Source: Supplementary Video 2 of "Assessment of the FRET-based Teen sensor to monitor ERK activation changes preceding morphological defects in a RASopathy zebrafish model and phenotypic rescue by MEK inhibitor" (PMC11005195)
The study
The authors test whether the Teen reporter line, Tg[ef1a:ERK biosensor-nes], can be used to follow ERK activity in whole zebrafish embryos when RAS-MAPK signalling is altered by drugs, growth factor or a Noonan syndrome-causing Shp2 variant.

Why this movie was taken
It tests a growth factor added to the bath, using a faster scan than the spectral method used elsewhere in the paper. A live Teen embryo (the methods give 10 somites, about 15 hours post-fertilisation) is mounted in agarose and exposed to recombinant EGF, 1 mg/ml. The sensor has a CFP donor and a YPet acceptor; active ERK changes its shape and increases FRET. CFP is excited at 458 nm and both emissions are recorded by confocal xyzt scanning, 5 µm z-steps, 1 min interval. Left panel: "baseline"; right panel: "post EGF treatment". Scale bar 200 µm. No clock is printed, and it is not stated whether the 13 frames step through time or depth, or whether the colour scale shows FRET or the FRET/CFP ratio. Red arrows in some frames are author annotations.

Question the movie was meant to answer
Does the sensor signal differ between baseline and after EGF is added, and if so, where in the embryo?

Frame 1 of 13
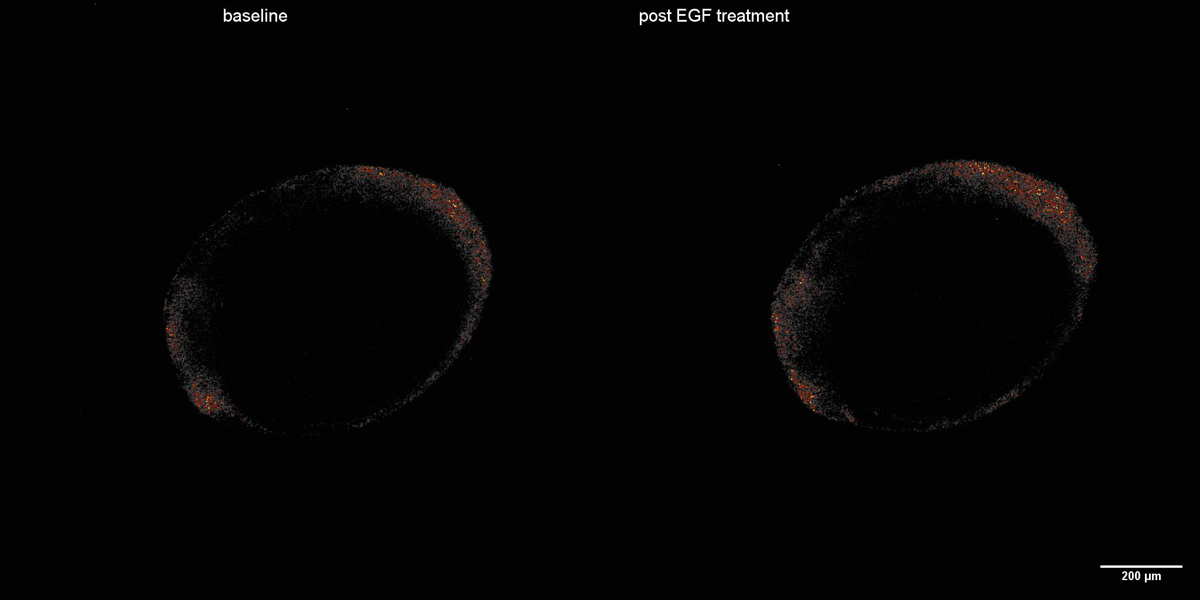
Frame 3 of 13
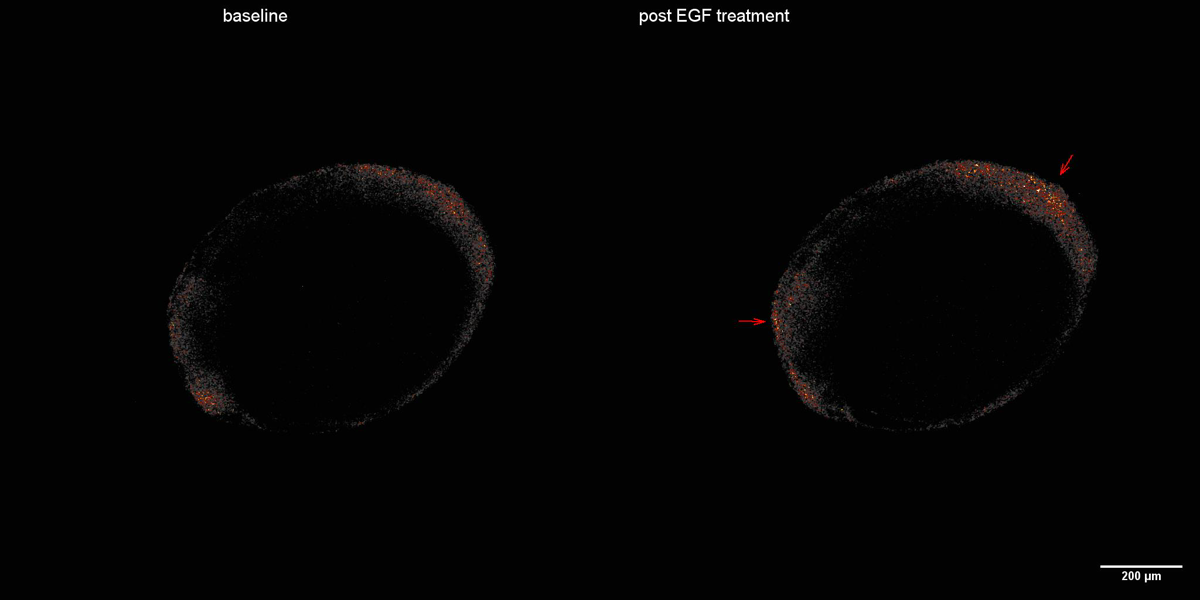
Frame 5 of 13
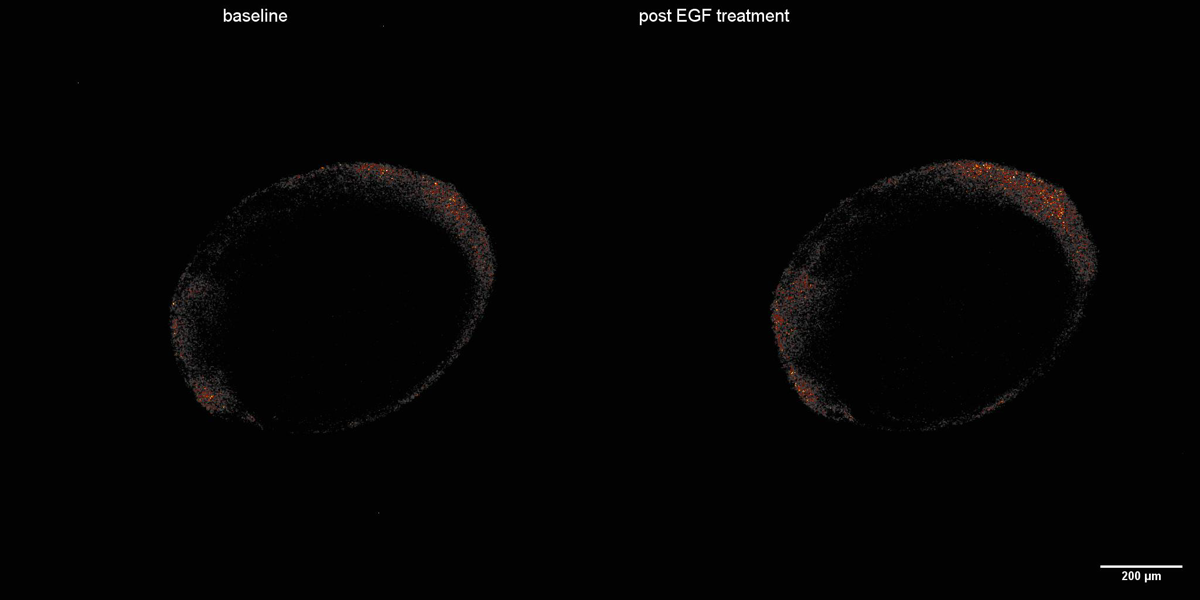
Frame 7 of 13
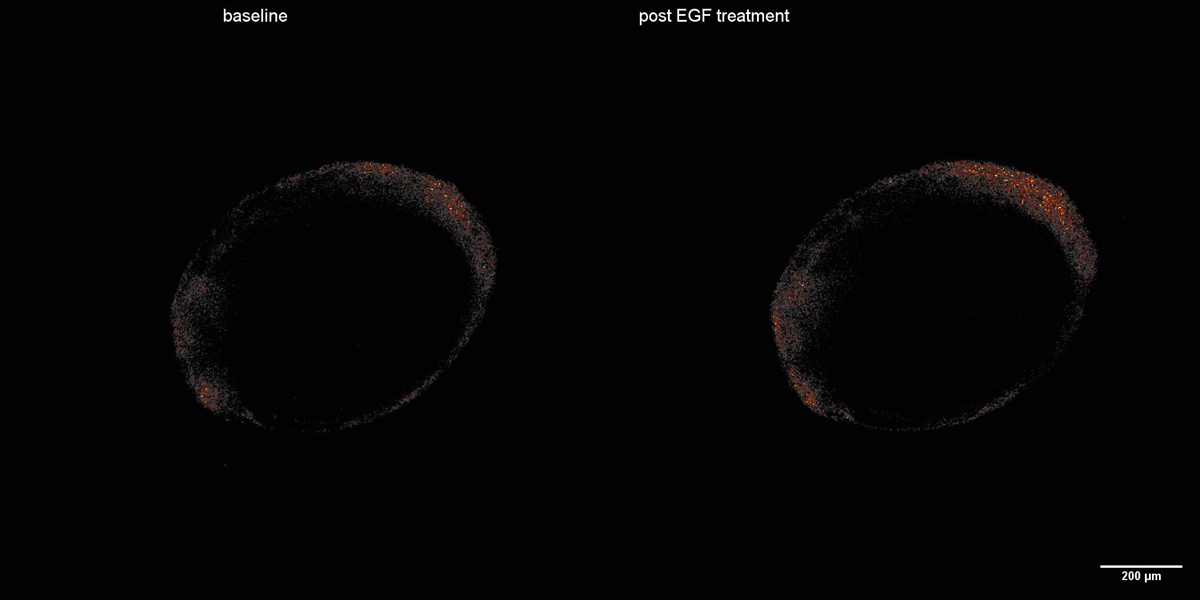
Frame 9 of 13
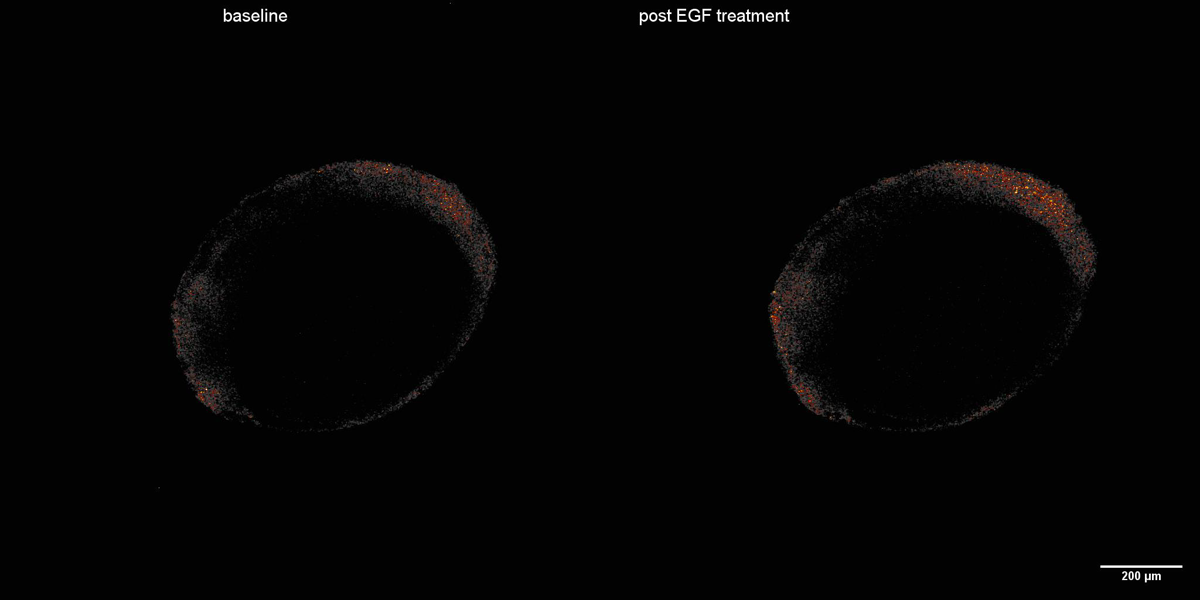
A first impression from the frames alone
One embryo-wide step in sensor signal between the series, proportionally larger in weak tissue than in strong tissue. The earlier notes' measurements put the step at about a fifth overall, with about 16% in the bright arc and 25-35% in faint tissue, and the sparse yolk signal also rises. Established: ERK reporters have a ceiling, so cells with active ERK at baseline can gain less than quiet cells. A real EGF response could therefore compress the contrast between FGF-type domains and surrounding tissue. The rise in yolk, where little sensor is expected, points instead to brighter imaging or an added background offset, which would also lift weak areas proportionally more. The two readings make opposite predictions for the FRET/CFP ratio.

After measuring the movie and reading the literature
Even brightening after EGF; unequal gain mostly display
In one zebrafish embryo with an ERK sensor, 159 of 176 tissue patches look brighter in the recording made after EGF, by a similar proportion in faint and most bright tissue, but the yolk brightens even more, so this movie cannot separate ERK activation from brighter imaging.

What cannot be tested comes first. Naming the cause needs raw FRET/CFP ratios and a vehicle-only second series, and neither exists in this movie. Supplementary Fig. 2, which shows the experiment, could not be displayed; I have its legend only.

The idea at stake: ERK sensors have a ceiling, so tissue already active should gain less from EGF. The first reader saw a step smaller in the bright arc than in faint tissue, and asked whether this was the ceiling or brighter imaging.

In this one embryo the step is real. It appears in 159 of 176 tissue blocks (17 fall), a 1.31-fold rise in red, against 1.04-fold for the same comparison inside the baseline. It is not simply drift: the tissue pattern barely changes across it, although arc and left side rise, and right yolk covering fades, throughout both series. Four of 36 sectors do not gain, so 'embryo-wide' is too strong.

The unequal gain is mostly a display effect. The scale runs grey, red, yellow, and pixels turning red lose green and blue. The brightest bin therefore gives 1.23 in red, 1.12 in luma and 0.95 in blue, while faint tissue agrees in all channels. Red gain is flat over mid and strong tissue, and sector gain is unrelated to brightness. Fitted colour-table models give strong/mid gain ratios of 0.96-1.00. Against me, red may overstate bright gains, the brightest bin is a little low, and the best-fitting model is the 0.96 one. Slight compression at the top is not excluded; the first reader's large difference is not supported.

The yolk is the awkward witness. It rises 2.25-fold, in 215 of 346 blocks (58 fall), at every depth, with more absolute gain towards the centre. Models need more gain in yolk than in tissue, so neither a tissue ERK response nor a plain change of brightness explains everything. Yolk specks become more numerous, not brighter. Agarose is clipped and uninformative. In Movie 1 yolk stays nearly steady while tissue fades, hinting that yolk light is not ERK activity (inference). I lean to imaging or optics for at least half of the step, at about even odds.

The paper reports this movie as a global ERK increase, backed by FRET/CFP in one embryo, pERK staining and blots. EGF may well act here. What is left as new is a caution: this movie's colours do not show a contrast-compressing response, and its brightness step is not independent proof of ERK activation.

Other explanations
1) EGF-driven rise supplying most of the step, about 0.38. For: abrupt; paper reports global ERK increase, FRET/CFP statistics in a single embryo, pERK staining and blots at 20-24 hpf; injection experiment plots gains of about 15-37%, n = 2 embryos. Against: yolk rises more than tissue; no vehicle series described for this experiment.
2) ERK ceiling compression, about 0.06. For: limited sensor range; brightest bin low in red (1.23), corrected lit-pixel ratio 1.22 in the brightest bin against 1.30-1.38 mid (includes arrow frames), and 0.96 strong/mid in the best fit. Red may itself overstate bright gain (simulation). Against: equal gain over most levels, no sector correlation, 1.00 in floor models.
3) Added background offset as main cause, about 0.03; as a small addition not excluded. For: disproportionate yolk rise and faint-pixel rise. Against: tissue intercept spans zero; agarose is clipped, hence no test.
4) Drift across an unseen gap as main cause, about 0.03. For: arc and left already rising; drift and step correlate 0.43. Against: those sectors need 8-17 frames of drift, but the pattern changed by about 1-3 frames; lower-left steps up against its trend.

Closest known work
Nearest: PMC11005195 (source, opened): same experiment, reports the rise as ERK activation with FRET/CFP statistics. Left over here: only the finding that the movie's unequal gain depends on the colour scale and that yolk rises too. PMC6337290 (passages opened): founding zebrafish sensor line, normal ERK domains; no EGF hit in the search. PMC5847612 (passages opened): FRET/CFP ratio in presomitic mesoderm; corrects for brightness, no EGF. PMC3926607 (passages opened): EGF steps in cultured cells with ratio, baseline subtraction, mutated sensor and dynamic range; the controls missing here. PMC7615346 (listing only): ERK translocation reporter in early zebrafish.

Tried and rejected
Offset as main cause. Drift alone. Rim scatter into yolk. Simple detector gain. First level-binned run mixed in arrow frames and was replaced; radial plots keep arrow traces. First colour-table fit sat on the edge of its grid and was repeated with a wider one; its preferred table is still a guess and no-floor and floor versions fit similarly (errors 6.2 and 9.6). It weakened my earlier statement that one uniform gain explains both tissue and yolk. Literature searches gave no direct match.

